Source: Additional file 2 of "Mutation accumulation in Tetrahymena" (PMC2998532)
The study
The authors propagate 20 lines of the ciliate Tetrahymena thermophila, all founded from one clonal culture, by transferring a single randomly chosen cell to a fresh drop of rich medium every 48 h. They follow fitness and survival of the lines to study how mutations and changes in chromosome copy number build up in the macronucleus, which divides without a spindle (amitosis). Each cell normally has a polyploid macronucleus and a small diploid micronucleus.

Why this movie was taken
It records living T. thermophila cells obtained from this experiment, to document their appearance and behaviour. DNA is stained with Hoechst 33342 (bright white in this greyscale, single-panel fluorescence image; cell bodies are only faintly visible). Cells were recorded directly on a Leica DMRA2 microscope and are free to swim. 71 frames, 696 x 520 pixels. The line and bottleneck number, frame interval and scale are not stated, and no clock or scale bar is visible in the frames supplied.

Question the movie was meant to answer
What do the shape, DNA staining and swimming of living cells from these lines look like, and do individual cells differ from one another?

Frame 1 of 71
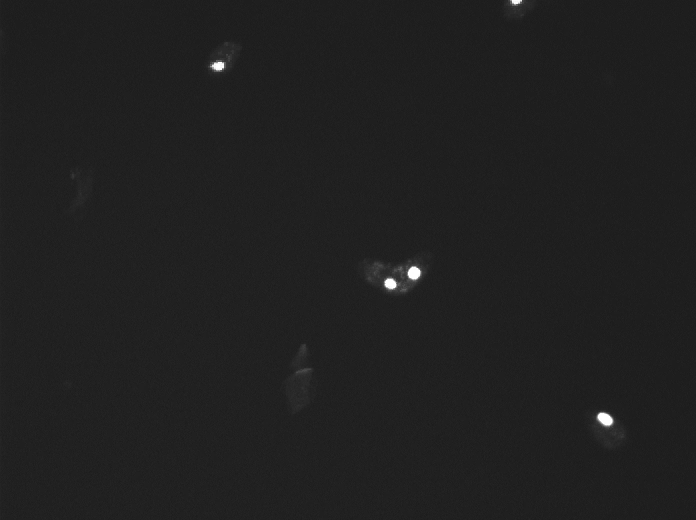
Tetrahymena thermophila is a single-celled ciliate that swims with rows of beating cilia and keeps two genomes. The small diploid micronucleus is the germline, transcriptionally silent during growth, and divides by mitosis. The polyploid macronucleus, put by other work at roughly 45 to 90 copies of most chromosomes (PMC9967165), runs the cell. It divides by amitosis, so without centromeres or a spindle its chromosome copies are shared out at random, and mutations and copy-number imbalances can build up over generations. Single-cell bottlenecks let even harmful changes persist; this movie asks how individual living cells from such lines look and swim.

The cells already differ. Several small oval cells each show one compact, Hoechst-bright macronucleus. The central cell is larger, bent into a crescent and holds two separate, rounded macronuclei. Amitosis normally runs together with cytokinesis (PMC10565251), so two fully separate macronuclei without a visible furrow make me suspect that fission has failed, though a single frame cannot prove it. Its faint cytoplasmic speckle is probably food vacuoles or mitochondrial DNA. Two dim bodies lack a bright nucleus and may be empty remnants, debris or out-of-focus cells. Micronuclei are not resolved, and the macronuclei are too saturated to compare DNA content. Swimming cannot yet be judged.

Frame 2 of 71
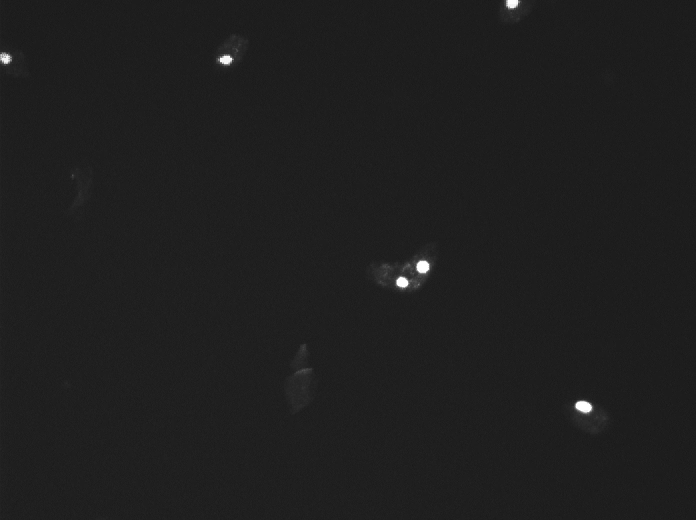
The cells are swimming, driven by cilia too fine to resolve here. The four nucleated cells already in view move in different directions, so a shared current cannot explain the shift, and a new cell enters at the left edge. The single-nucleus cell at lower right travels farthest, over half a body length. The crescent cell advances about half as far and turns slightly, while the cell near the top edge barely moves. With one interval of unknown duration, this doesn't yet show a lasting difference in swimming ability.

The crescent cell keeps its bend, and its two macronuclei turn together at constant spacing, so they are carried within one connected body. No furrow visibly deepens, but this interval may be far too short to show cytokinesis, so arrested fission remains only a possibility.

The two dim bodies do not move at all, which favours dead remnants or debris over swimming cells out of focus.

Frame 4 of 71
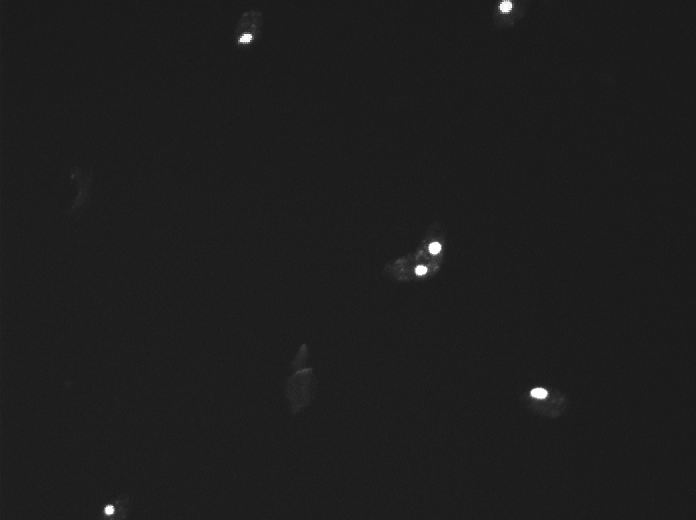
The cells keep swimming at their own paces over both steps. The single-nucleus cell at lower right is still fastest, covering about one body length, while the cell at the top edge hardly advances. This repeats the earlier ranking, but a slow cell could be turning, touching the glass or swimming out of the focal plane, so it is not yet evidence of inherited weakness.

The crescent cell travels about a quarter of its length and turns steadily by about 20°, its two macronuclei holding their spacing. Cilia probably push unevenly around this bent body, steering it along an arc, although normal cells also curve. No furrow appears.

The macronucleus leads in the fast cell but trails in the upper single-nucleus cell, so it sits off-centre toward different ends relative to travel. Which end is anterior cannot be resolved.

The cell at the left edge disappears, leaving the field or focus, and another enters at the bottom. The dim bodies stay put, further supporting remnants or debris.

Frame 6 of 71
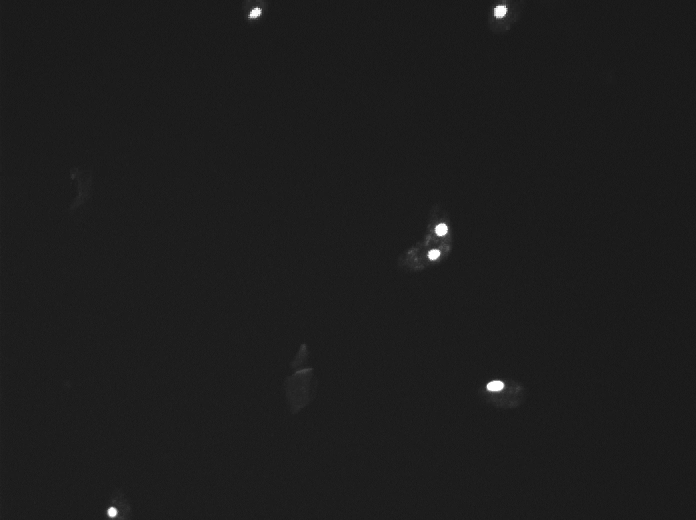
Each cell continues on its own swimming course. The single-nucleus cell at lower right covers about one body length, as over the previous two steps, so its cilia are driving a steady run. Its macronucleus stays at the leading side and keeps its oval outline. It could be elongating early in amitosis, or simply be an ovoid nucleus seen side-on.

The crescent cell again advances about a quarter of its length and turns roughly 15° in the same direction. This repeated turn supports steering by its bent body, though it doesn't prove it. Cytoplasm remains continuous between its two macronuclei, with no notch on the convex side, so fission has not visibly progressed.

The newcomer at the bottom moves inward, then doubles back for almost no net travel, probably by turning or briefly reversing its ciliary beat. Its small net displacement therefore isn't inactivity. The upper cell is swimming out of the field with its macronucleus trailing, while the cell at the top edge edges slowly inward.

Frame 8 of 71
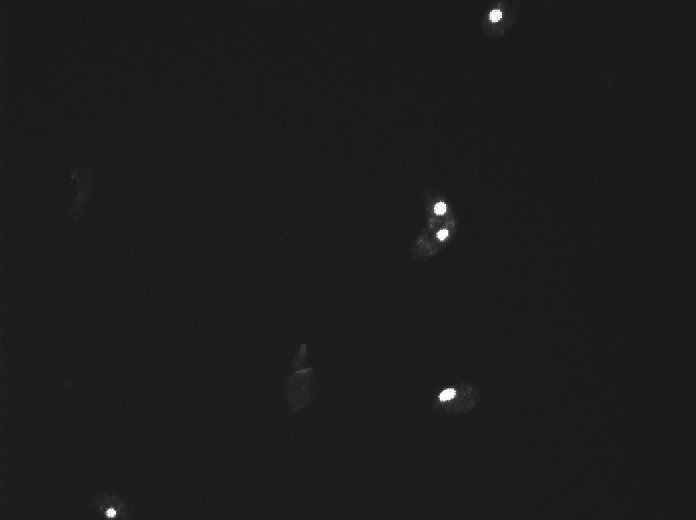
The fast single-nucleus cell at lower right keeps up its run, again covering about one body length, and now swings body and macronucleus together by roughly 20°. Its macronucleus stays about one and a half times as long as wide and keeps its off-centre place on the same flank, so the cell is not visibly rolling about its long axis. In open fluid T. thermophila rolls along a helical path, and some cells leave that path only after hitting glass (PMC8531007), so this one is probably swimming close to a glass surface with one face toward us. Because the view is fixed, a changing angle does not explain the oval outline; an ovoid nucleus or early amitosis both remain possible.

The crescent cell advances a little over a quarter of its length and turns about 20°. Its macronuclei and trailing arm swing together while their spacing and the bend persist, so the cell behaves as one stiff body, with no furrow visible.

The bottom cell dips toward the edge and returns, its faint cytoplasm shifting around the macronucleus: it is active but turning almost on the spot. The upper cell has swum out of the field, while the top-edge cell creeps further in.

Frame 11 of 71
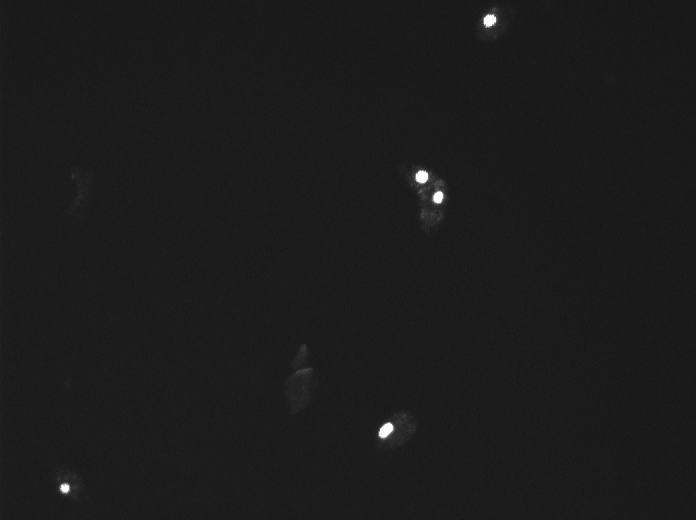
The lower-left cell has switched from turning on the spot to a directed run. It travels more than a body length, gaining speed across the interval, so its earlier lack of progress was behavioural, not an inability to swim.

The fast single-nucleus cell holds its pace, about half a body length per step, but its path now curves as body and macronucleus swing together. The crescent cell advances about half its length and turns roughly 30° in the same rotational sense. Because an unbent cell also curves, the bend is not needed to explain turning; asymmetric ciliary beating or swimming near the glass could do it.

The fast cell's macronucleus stays elongated and on the same flank while the cell turns by about 25°, so there is still no sign of roll. Without a constriction, early amitosis remains possible but unproven.

The crescent cell's macronuclei keep their spacing with no furrow. The trailing one looks slightly smaller, perhaps from unequal amitosis, but focus or viewing angle could explain it. The top-edge cell still barely advances.

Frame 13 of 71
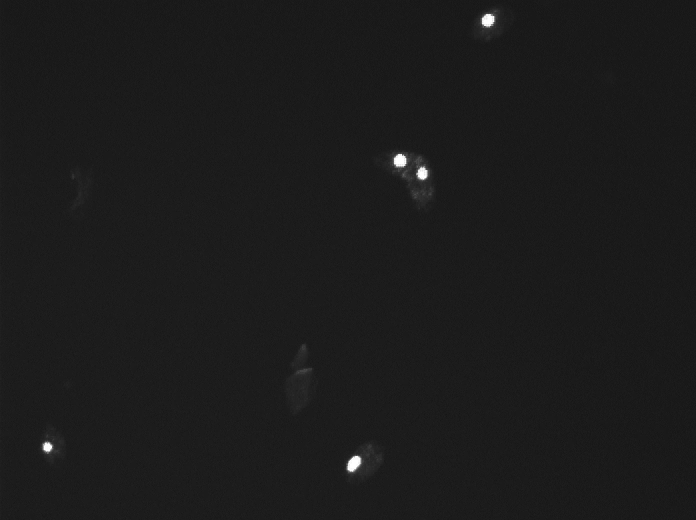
The lower-left cell sustains its run, covering just over a body length at an even pace while its heading swings by about 20°. It now nearly matches the single-nucleus cell at lower right in absolute speed, so the early ranking doesn't reflect fixed swimming abilities: the same cell can turn on the spot and then run, probably by changing how its cilia beat.

The lower-right cell covers about one body length and now goes nearly straight. Its macronucleus stays elongated at the leading side without a constriction, so amitosis has not visibly advanced.

The crescent cell remains slower, advancing about a third of its length while turning roughly 20° in the same sense as before. This persistent turning favours steering by its bent body, though not exclusively. Its cytoplasm stays continuous with no furrow. The trailing macronucleus looks rounder but still slightly smaller, so unequal amitosis remains possible, though saturation prevents a DNA comparison. The top-edge cell remains almost stationary.

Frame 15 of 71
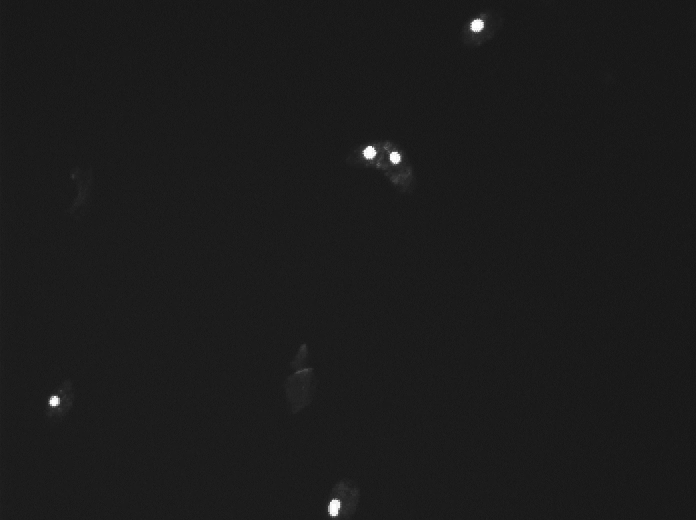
The crescent cell is still steering a leftward arc: it advances a bit over a third of its length and turns nearly 20° in its usual sense. Its trailing arm swings by the same angle as its paired macronuclei, so the bend is a fixed shape rather than active flexing, probably held by the stiff cortex that also anchors the cilia. No furrow appears. The trailing macronucleus still covers only about four-fifths of the leading one's area. Turning within the image plane keeps the same face in view, so this fits a real size difference but focal depth could also produce it.

Both fast single-nucleus cells cover about one body length on curved paths, but in opposite senses: the lower-right cell turns the same way as the crescent cell, the lower-left cell the other way. A current or a single glass surface imposing one handedness is therefore unlikely to explain all the turning. In both cells the macronucleus rides on the outer flank of the curve, so they may be showing us opposite faces of the same lopsided body and beat.

The top-edge cell, almost still over the last interval, now creeps about a third of a body length inward at a steady pace.

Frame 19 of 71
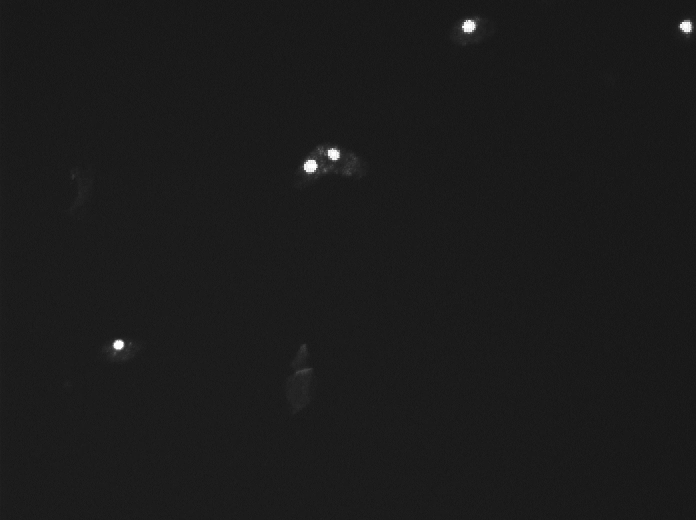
The crescent cell is swimming in a circular arc toward its concave side, advancing about three-quarters of its length at an even pace while turning roughly 35°. Tetrahymena normally rolls as it swims, which averages uneven thrust into a helix. This cell's concavity stays on the inside of the turn, so it isn't visibly rolling, and its asymmetry probably accumulates as curvature.

Its macronuclei keep their spacing, but the pair is shifted forward: one lies about a quarter of the way back from the leading tip, the other just behind the middle, leaving the long trailing arm without one. A division plane between them would be somewhat off-centre, which, with no furrow, modestly favours disturbed fission over ordinary division.

The lower-left cell sustains its run for about two body lengths, curving nearly 30° the opposite way. The lower-right cell swims out of the field, so its suspected amitosis remains unresolved. The top-edge cell slows to about a fifth of a body length as its cytoplasm reorients around the macronucleus, suggesting turning. Another cell edges in at upper right.

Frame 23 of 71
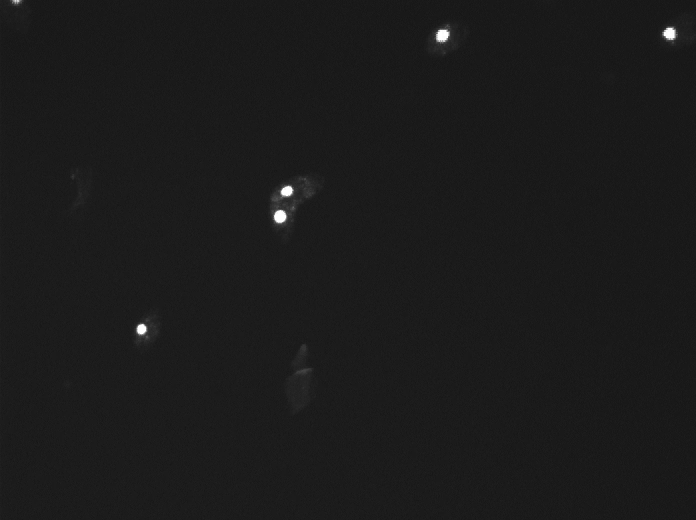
The lower-left cell breaks off its run and changes course, much like a ciliate avoiding reaction. It advances, stalls for two steps while its body swings around an almost stationary macronucleus, then sets off roughly 65° from its old heading. In ciliates, calcium entry briefly reverses the ciliary beat and produces such turns; clear backward swimming is not visible, so reversal remains a guess. It pivots against the sense of its earlier curve, so its turning direction is not fixed.

The crescent cell shows no such switching. It again covers about three-quarters of its length but turns roughly 50°, tightening its circle toward the concave side, which strengthens the case for steering by its shape. Its macronuclei keep their spacing, no furrow appears, and the trailing one still looks smaller.

The top-edge cell accelerates to about two-thirds of a body length, so its slowness was at least partly behavioural. The upper-right cell moves inward, and another appears at the upper left.

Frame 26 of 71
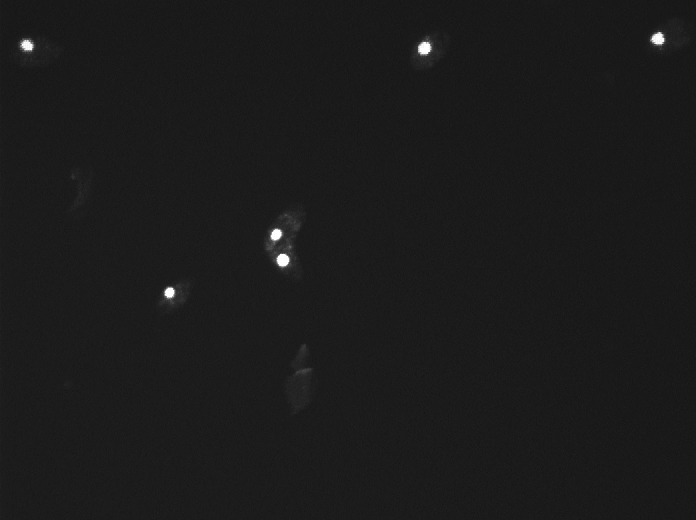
The upper-left newcomer shows the clearest sign yet of an avoiding reaction. It swims inward for over a body length, then in the last step backs up by about a third of its length while its body swings nearly 90°. A brief calcium-driven reversal of its ciliary beat would produce this, though one step cannot exclude tilting out of the focal plane.

The lower-left cell resumes running after its turn, covering over one body length before slowing. It curves gently in its original sense again, so its earlier pivot was a temporary change.

The crescent cell keeps circling toward its concave side, advancing about 0.6 of its length and turning nearly 30° with both macronuclei. No furrow appears. It still isn't visibly rolling, so the trailing macronucleus, though it looks smaller at every heading, is always seen from the same face and focal depth could still explain it.

The top-edge cell maintains its slow inward pace.

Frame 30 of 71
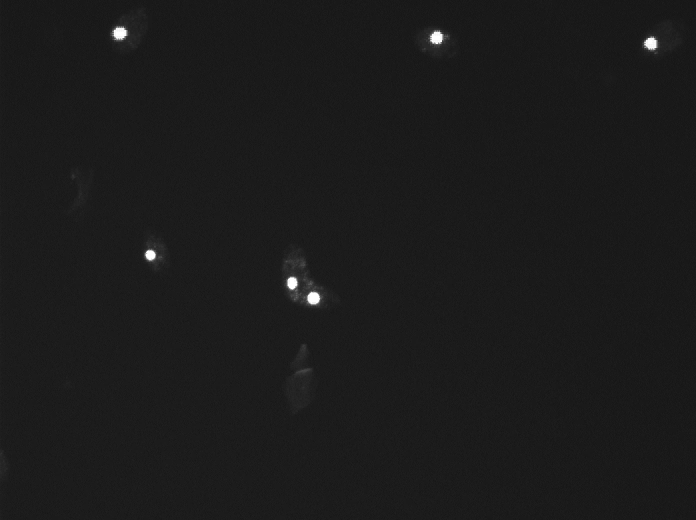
Three single-nucleus cells reorient in this interval, showing that stop-and-turn behaviour is common here. The lower-left cell repeats its earlier sequence. Its macronucleus stays almost in place for two steps while the body swings by about 85°, then it runs off on a new heading at about half a body length per step. The upper-left cell darts inward by over two body lengths, then backs up by nearly half a length as its body swings round. The top-edge cell also backs up, by about a third of its length toward the edge it came from, while its body swings some 65° in the opposite rotational sense to the other two. Backward steps after forward swimming in two cells strengthen the case for avoiding reactions, probably from brief calcium-driven ciliary reversals. The upper-right cell only creeps.

The crescent cell makes no such break. It swims steadily for about 0.6 of its length, turning some 40° toward its concave side. Its trailing arm and both macronuclei rotate together at unchanged spacing, and no furrow forms. Shape-driven circling remains the best explanation, though whether it can perform avoiding turns is unknown.

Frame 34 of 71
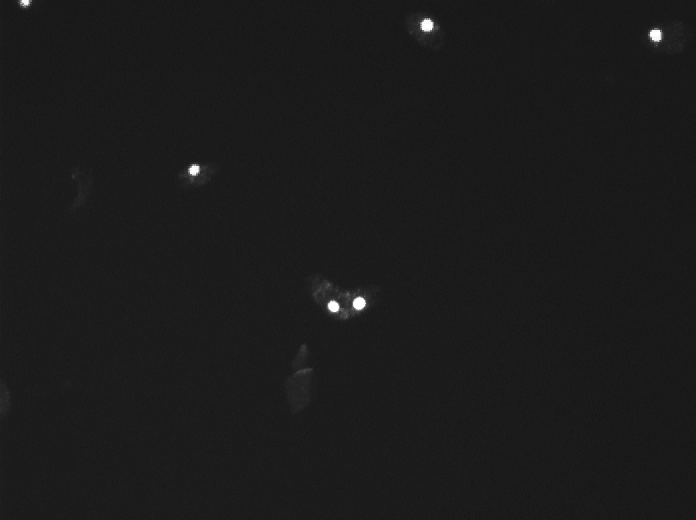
The upper-left cell now completes what looks like an avoiding reaction. After backing up earlier, it spends two steps swinging its body to the other side of a nearly stationary macronucleus, then darts off at over a body length per step and is leaving the field. Backing, pivoting and a new run in sequence strengthen that reading, although the calcium-driven reversal remains inferred.

The crescent cell circles without a break, covering about 0.6 of its length and turning some 40° with its macronuclei at fixed spacing and no furrow.

The lower-left cell, however, weakens my case for shape-driven circling. Unbent, it runs over two body lengths while curving about 65° in the opposite sense, with a radius only slightly larger than the crescent's. Its macronucleus stays on the outer flank, so it isn't visibly rolling either. Swimming close to glass could suppress roll in both. What still sets the crescent cell apart is its persistence in one turning direction, without pauses or reversals.

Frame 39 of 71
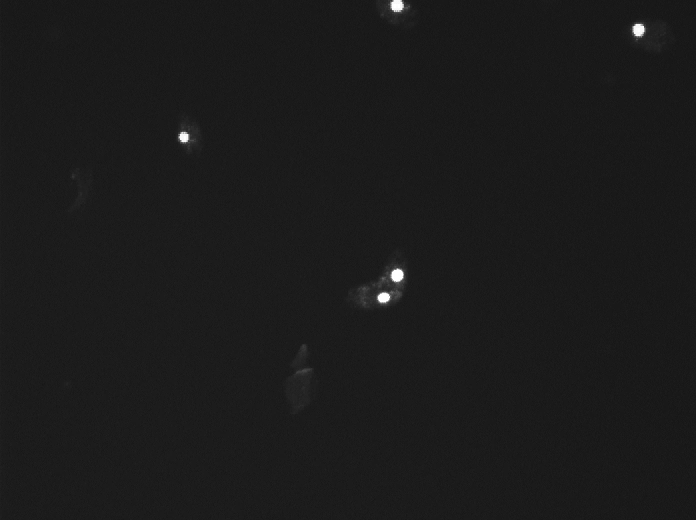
The former lower-left cell, now up and to the left of the crescent cell, performs its clearest avoiding reaction yet. It runs forward for about half a body length, backs up by about a third of its length over two steps while its body swings close to 90°, then accelerates away roughly 100° off its old heading. Its earlier turns showed only pivoting, so visible backing now strengthens the case for a transient ciliary reversal, probably driven by calcium. It meets no visible obstacle, so the reversal may be spontaneous or provoked by the intense excitation light.

The crescent cell keeps up its uninterrupted arc, advancing about 0.65 of its length and turning some 50° toward its concave side, a little more tightly than over the last interval. Its macronuclei hold their spacing and no furrow forms. If light triggers the reversals, this cell shares the exposure without reversing, but that doesn't show it is unable to.

The top-edge cell is swimming out steadily, and the upper-right cell creeps inward.

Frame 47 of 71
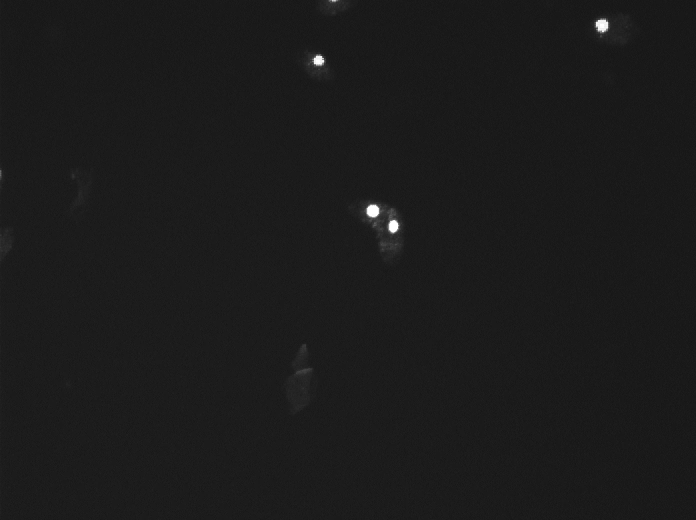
The two best-followed cells show two kinds of sustained turning. The crescent cell circles without a break, advancing about one body length while turning roughly 85° toward its concave side, close to its previous rate. My estimates now add up to more than a full circle, always in the same sense. A constant thrust asymmetry set by its fixed shape would produce this. Its macronuclei keep their spacing and no furrow forms. The trailing one is ovoid, and its long axis rotates with the body, so it is probably held in place in the cytoplasm.

The cell upper left of it runs some five body lengths without reversing, slowing gradually as it curves about 130° the opposite way. An unbent cell can thus also turn persistently, though on a circle nearly twice as wide here, so the crescent's distinction is now tightness and duration.

The top-edge cell did not simply swim out, as I suggested: it skirts the edge and its macronucleus re-enters. The upper-right cell glides slowly inward, macronucleus leading.

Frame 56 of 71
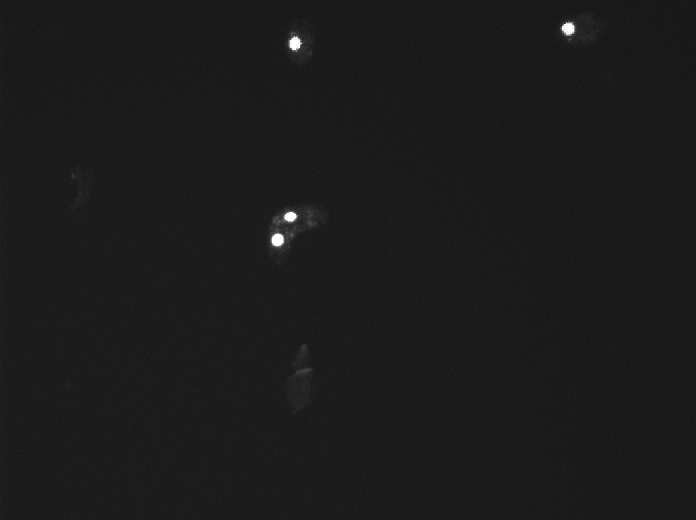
The former runner, the cell up and to the left of the crescent, performs its strongest avoiding reaction. It stalls for one step, then backs up by about two-thirds of its length, straight against its old heading, while its body swings some 65°. It pivots about 55° more around a stationary macronucleus and swims out past the top edge, roughly 150° off its old course. Backing this far, without visible contact, is strong evidence of a brief reversal of the ciliary beat, though calcium entry remains inferred.

The crescent cell shares none of this. It keeps circling, as expected if its fixed body shape gives a constant thrust asymmetry, advancing nearly one and a half body lengths and turning about 100° toward its concave side, around 11° per frame throughout. My estimates now total about 1.6 circles. The ovoid trailing macronucleus swings by the same 100° or so, supporting its being held in the cytoplasm. Spacing between the macronuclei is unchanged and no furrow appears.

The cell now above the crescent is the top-edge cell, which has curved inward in the same sense as the crescent. The upper-right cell glides almost straight for about three-quarters of a body length, more slowly than the crescent, so slow swimming alone doesn't explain circling.

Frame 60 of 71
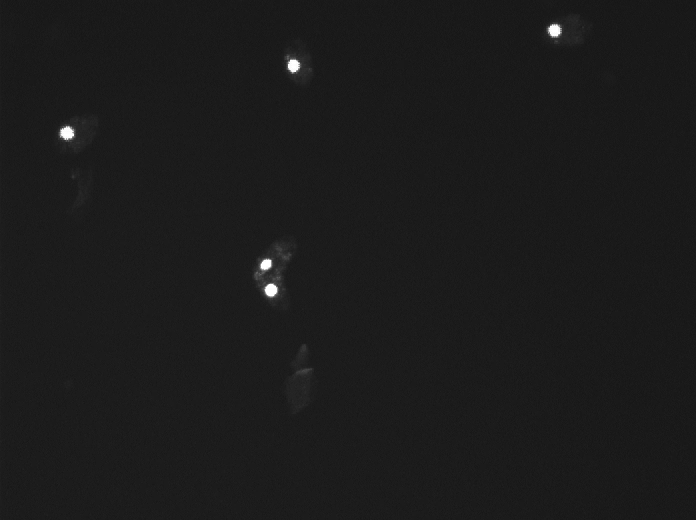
A cell newly arrived from the left edge gives what looks like an avoiding reaction, this time beside an obstacle. It swims in at about one body length per step with its macronucleus trailing, and its front comes up to the dim, motionless body there. In the last step it backs up by about a third of its length and swings its body nearly 90°. In other ciliates, touch at the anterior end lets calcium in and briefly reverses the ciliary beat, so contact may be the trigger. But contact isn't resolved, the two could lie at different depths, and earlier cells reversed in open fluid.

The crescent cell keeps circling, advancing about 0.7 of its length and turning some 40°, with fixed macronuclear spacing and no furrow. Its arc is bringing it close to the other dim body, a chance to see whether it can reverse.

The upper two cells glide nearly straight, covering about half and a third of a body length.

